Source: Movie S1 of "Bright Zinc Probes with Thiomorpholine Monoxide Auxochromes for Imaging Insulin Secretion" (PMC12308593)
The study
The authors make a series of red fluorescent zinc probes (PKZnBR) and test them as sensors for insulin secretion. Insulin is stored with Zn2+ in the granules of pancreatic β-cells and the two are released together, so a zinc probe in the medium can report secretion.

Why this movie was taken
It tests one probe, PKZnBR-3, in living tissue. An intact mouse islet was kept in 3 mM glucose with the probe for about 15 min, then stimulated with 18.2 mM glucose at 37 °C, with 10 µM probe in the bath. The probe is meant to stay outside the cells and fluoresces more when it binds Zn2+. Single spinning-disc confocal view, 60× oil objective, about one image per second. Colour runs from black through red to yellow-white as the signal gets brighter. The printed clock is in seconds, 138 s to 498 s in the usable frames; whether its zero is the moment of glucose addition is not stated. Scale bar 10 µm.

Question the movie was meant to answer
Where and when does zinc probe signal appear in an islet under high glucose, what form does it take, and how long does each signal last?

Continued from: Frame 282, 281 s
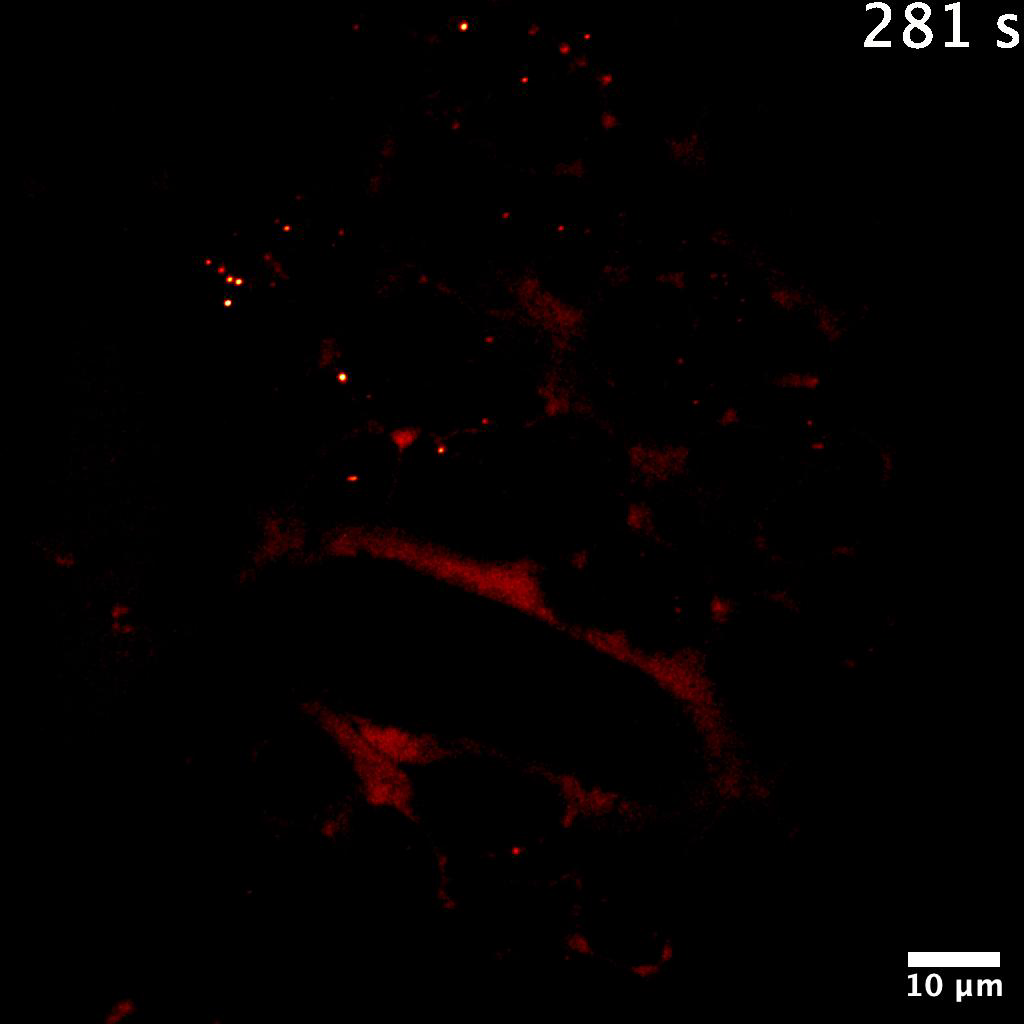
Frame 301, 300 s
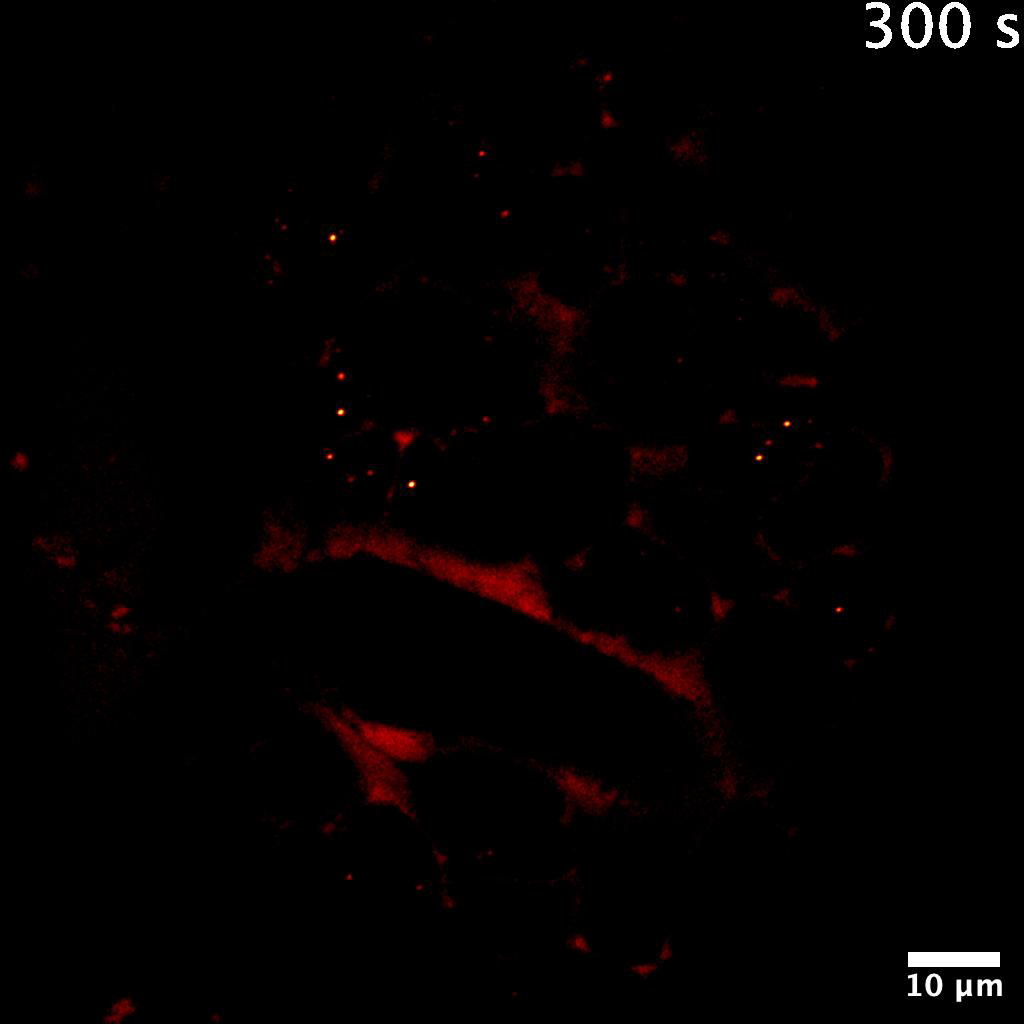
The islet continues to release zinc in local bursts, now including its lower edge. The upper-left cluster at 281 s is gone by 284 s. By 287 s a short row of about four sites, some 5 µm long, lights up at the lower right, and by 290 s only one remains. That survivor is still visible at 300 s while its neighbours cleared within about 3 s, again pointing to site-specific dissolution, pore opening or confinement. A site near the upper left likewise lasts from 290 to 300 s.

Along the lower edge, isolated sites appear at 290, 294 and 297 s, each at a new position and each brief, so release-competent cells probably lie there too. On the left, about five sites near the triangular junction are lit at 300 s, probably another small β-cell burst.

The lower-left wedge becomes sharper at its edges without brightening, while the long wedge's far end starts to break up and blobs outside the active tissue strengthen slightly. Such mixed changes fit a slight focus shift or tissue movement better than pooled zinc.

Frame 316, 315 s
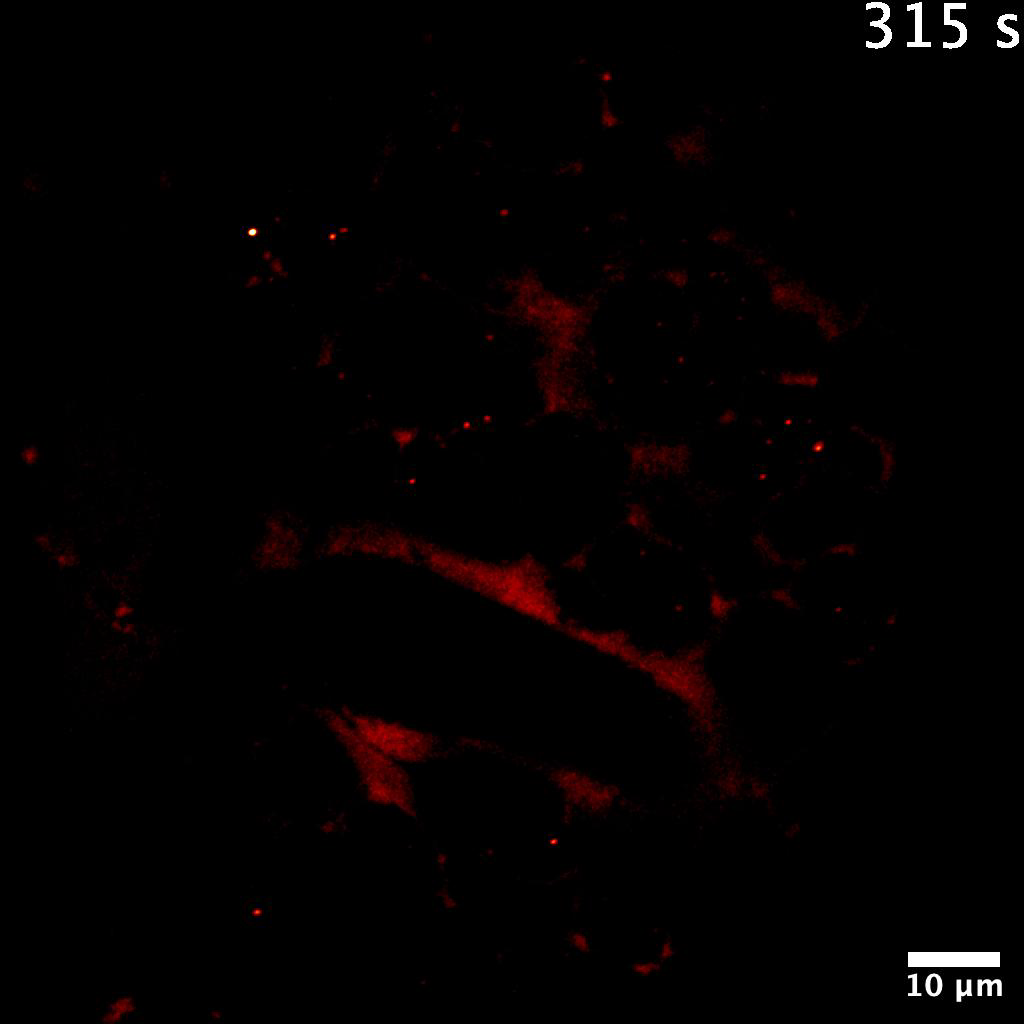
The islet lets its left-hand burst run down while release passes to other places. Most of those sites are dark by 305 s, but the one below the triangular junction fades in place and is still faintly visible at 315 s. Two older survivors, at the upper left and in the lower-right row, have now dimmed over roughly 25 and 28 s. Gradual fading without movement fits slowly dissolving cargo or confined zinc better than drifting vesicles.

The right-hand group stays active: one site lights by 305 s and lasts through 315 s, while another flares at 310 s about 1 µm from an older site and is gone by 315 s. Near the upper wedge, a trio lasts only a few seconds around 312 s. At 315 s a new site sits on the faint border running from the triangular junction, consistent with release into an intercellular cleft.

The long wedge dims at its left end and develops a small dark gap while the upper wedge broadens, again suggesting tissue or focus shift.

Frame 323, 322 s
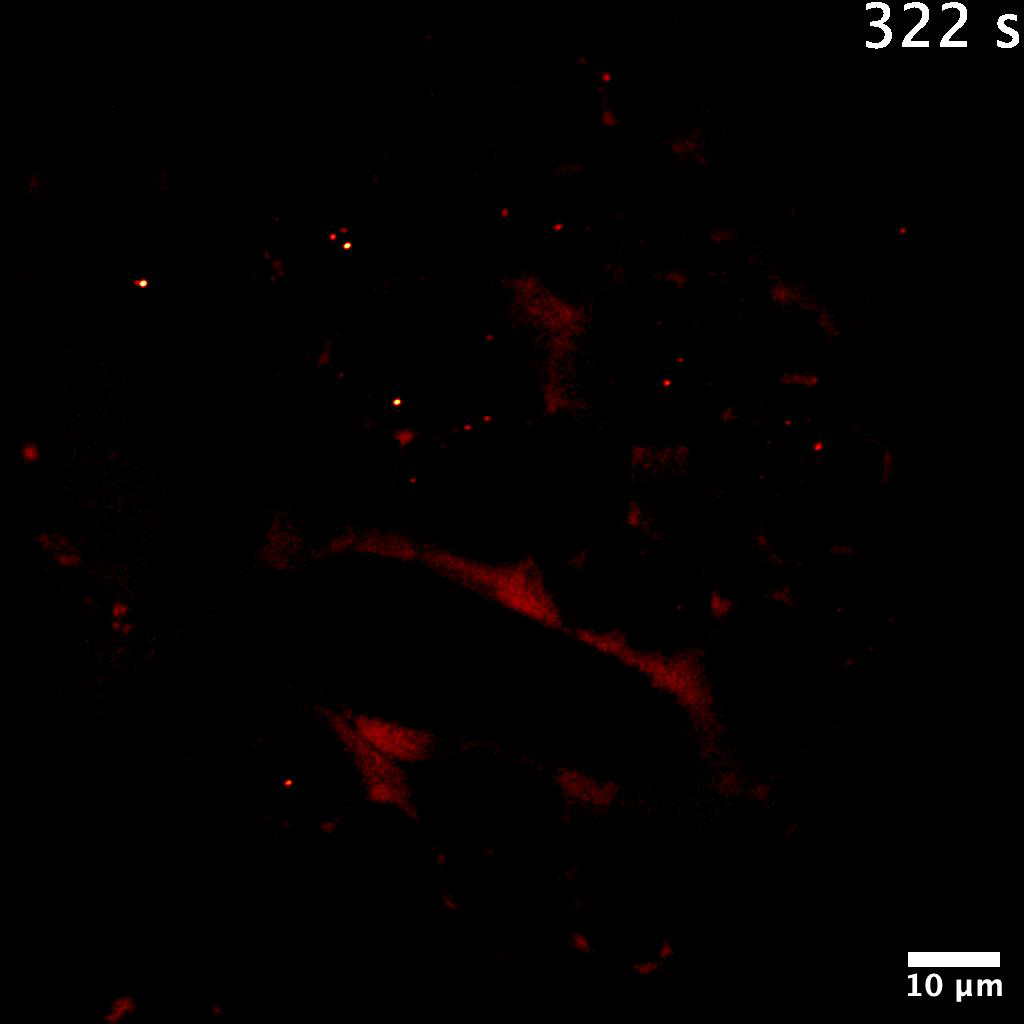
The islet keeps releasing zinc at scattered sites, each probably one granule or a few, and no large synchronous burst appears. The bright upper-left site at 315 s dims within a second and is gone by 317 s, and both lower sites vanish by 316 s, so these clear quickly. Sites near the top edge flare between 316 and 318 s and do not last.

By 321 s a bright site opens under 2 µm from the surviving upper-left pair, and at 322 s others appear toward the outer left, about 4 µm above the triangular junction, in the right-hand tissue and at the lower left. Several β-cells probably fire independently here, though one frame per second cannot resolve their order within that second.

The site below the junction and the pair along its border remain, dimmer but fixed, as slowly dissolving or trapped zinc would. The upper and long wedges fade slightly as these releases begin, so the wedge signal still does not track release.

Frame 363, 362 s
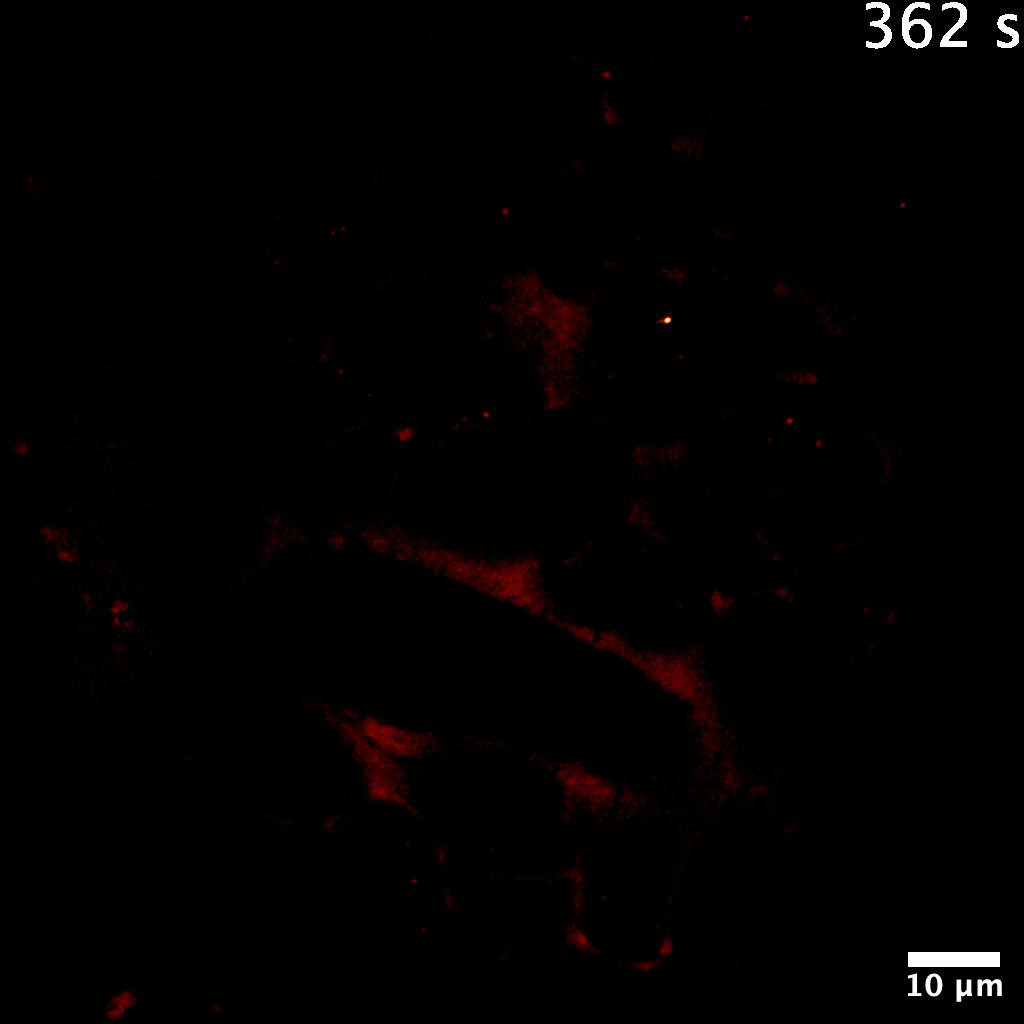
The islet slows to sparse releases, most of them solitary. One small burst interrupts this at 331–333 s, when about four sites light in the right-hand and central tissue and one farther left; all are dark by 335 s. Otherwise individual sites light up at the lower right at 334 s and the upper right at 342 s, then at scattered left-hand and lower positions by 355 s; the bright ones clear within about 7 s. By 362 s one bright site has opened right of the upper wedge. Fewer Ca2+-driven bursts or depletion of readily released granules could explain this lull, but Ca2+ was not imaged.

Retention continues at some sites. One above the upper wedge, lit by 324–325 s, fades in place over about 30 s, while a right-hand site that was already faintly lit brightens by 329 s and remains visible at 362 s, probably through slow dissolution or repeated release.

At the lower edge, thin borders now partly outline a body about 10 µm wide, likely intercellular clefts around one cell. The long wedge simultaneously loses about half its brightness and breaks up, and fixed features shift slightly, so a focus change is likelier than zinc spreading along the clefts.

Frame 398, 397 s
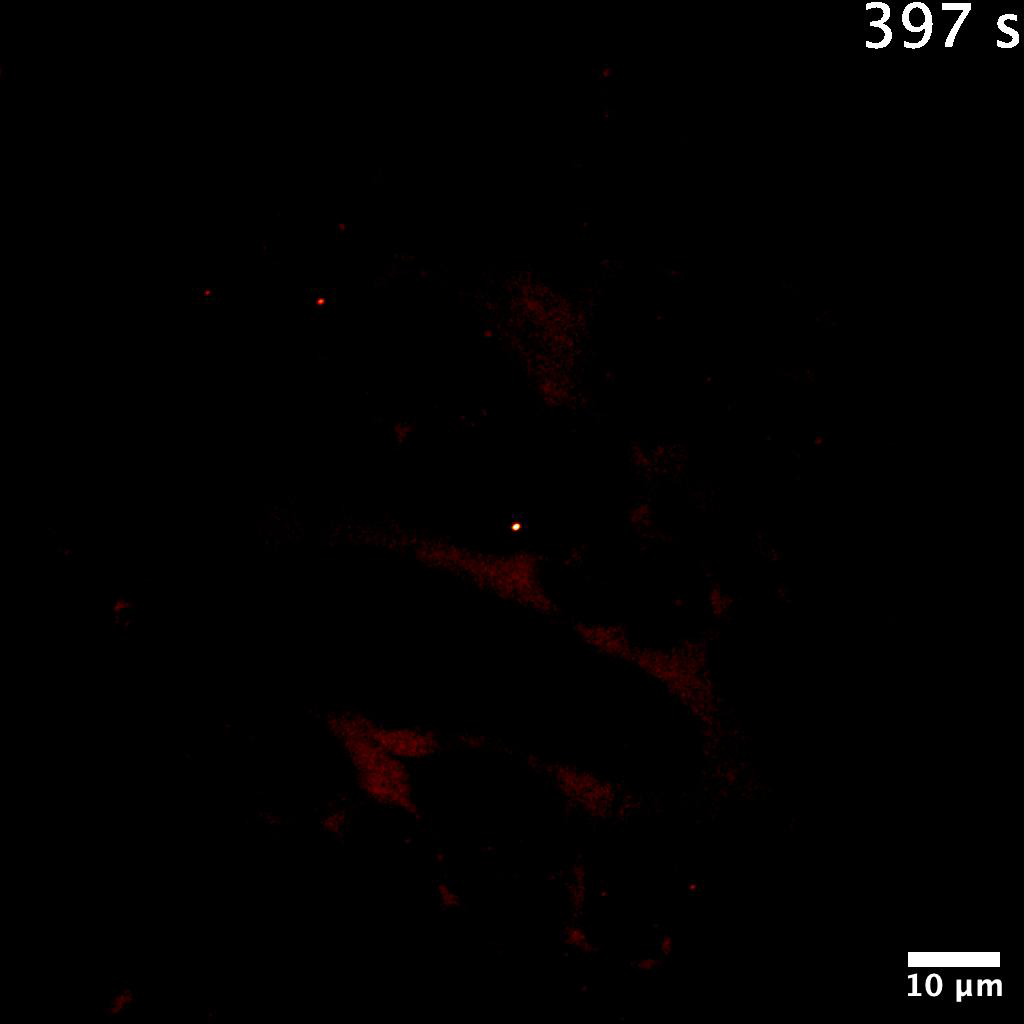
The islet leaves its lull and resumes release in small groups of sites that shift between regions. About six sites light together across the upper left and right at 367–368 s. Most are dark by 374 s, as four or so appear near the lower edge, and a lower-left group of about six fires at 382–384 s. Such turn-taking still suggests local Ca2+ bursts in separate β-cells, and it means the earlier quiet was not lasting granule depletion.

One upper-left site lights by 369–370 s, about 1 µm from a spent one, climbs slowly to a peak near 382 s and is only dimming at 397 s. That rise and plateau fit repeated release or prolonged granule emptying better than one quick discharge. A spot within the upper wedge lights at 374 s and disappears by 391 s, possibly release into that space.

By 397 s the long and upper wedges and the blobs outside the active tissue have dimmed, while the lower-left wedge keeps its signal and a new site above the long wedge is bright. Such uneven dimming fits a focus change or tissue movement better than zinc clearance.

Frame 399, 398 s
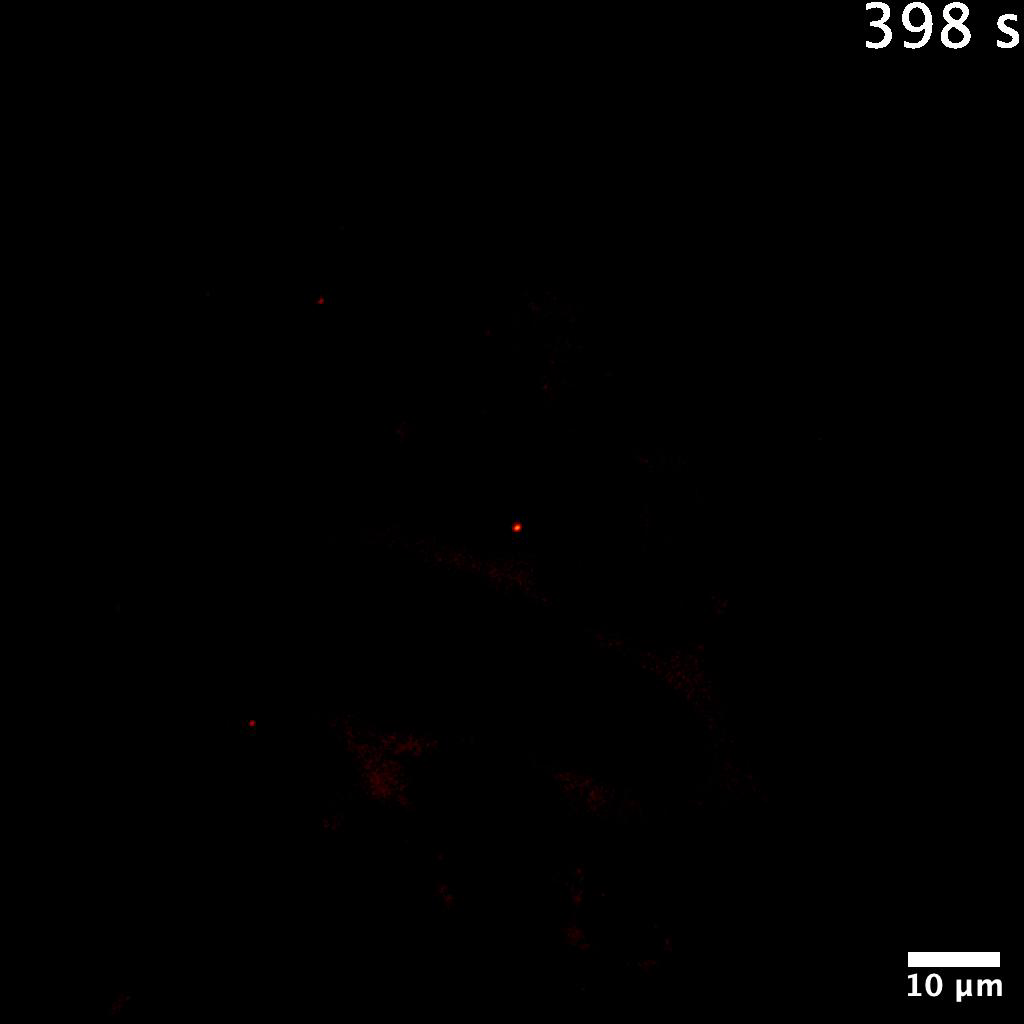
The islet probably did not change its zinc release on the scale this frame suggests. Within one second the wedges, the blobs outside the active tissue and the site above the long wedge all dim, while keeping their positions and broad outlines. Zinc clearing from separate granules and clefts would not be so synchronous, so an imaging change is the likeliest cause. The loss is uneven: the upper wedge falls to about a tenth, the lower-left wedge only to about a third. A focus change or tissue movement therefore fits at least as well as a uniform drop in illumination.

The site above the long wedge and the long-lived upper-left site remain in place, so both still hold zinc-bound or trapped probe. How much zinc either lost cannot be judged here. The upper-left signal has now lasted about 29 s.

One site has appeared left of the lower-left wedge, where no comparable spot was visible a second earlier. Because it brightens against the general dimming, it probably marks a fresh granule fusion, which suggests that β-cells there are still secreting.

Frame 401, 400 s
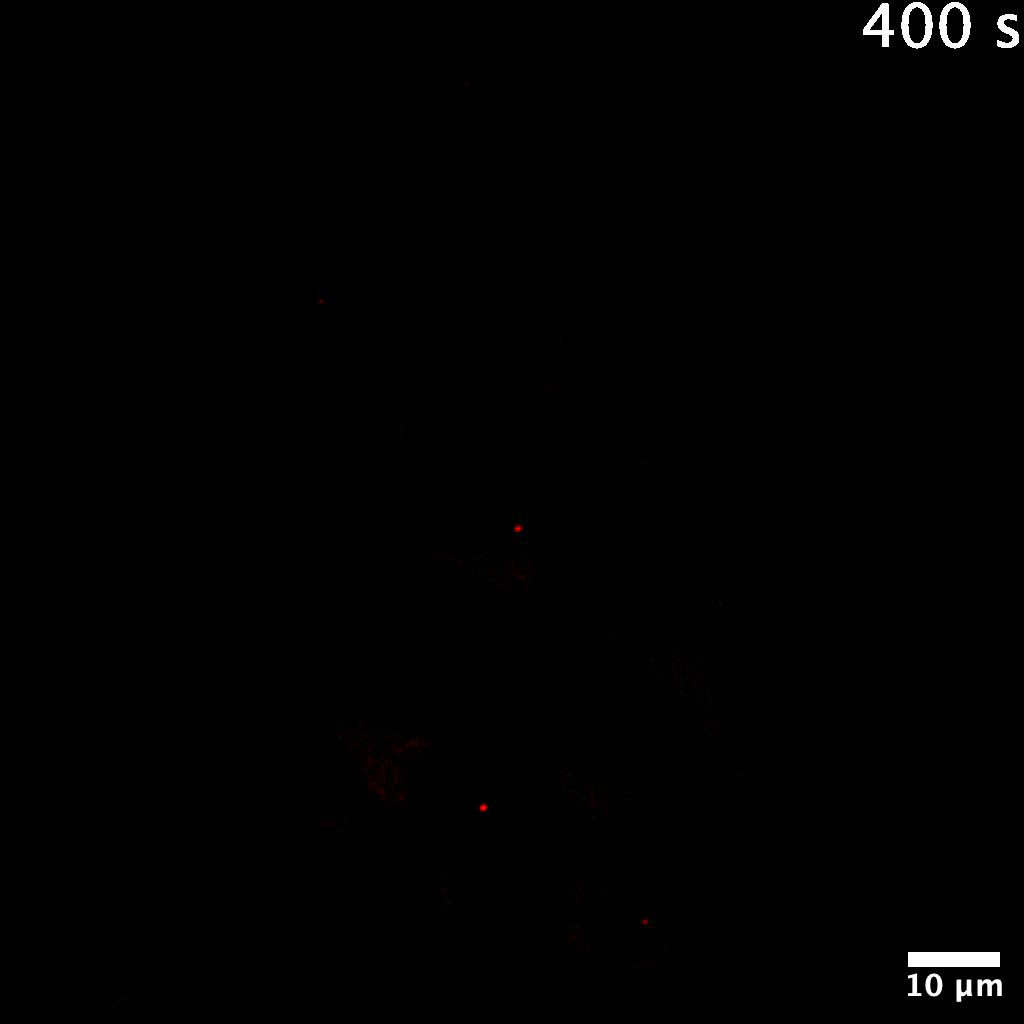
The islet keeps releasing zinc along its lower part even as overall signal keeps falling. A site opens between the lower-left wedge and the small patch to its right at 399 s and brightens at 400 s while its surroundings dim, so it is probably a fresh granule fusion still emptying, or a second release at the same spot. At the lower edge, a bright site appears at 399 s and is gone a second later. Dimming alone does not explain that loss, because the comparably bright site above the long wedge remains visible, so quick zinc dispersal is likelier. Another site opens at the lower right by 400 s.

The upper-left site, now about 31 s old, stays fixed but weaker. The site left of the lower-left wedge has practically vanished, perhaps through clearance plus dimming.

The wedges and outside blobs fade together again, arguing against zinc clearance. The lower-left wedge again survives better than the rest, so a focus change or tissue movement remains as likely as falling illumination.

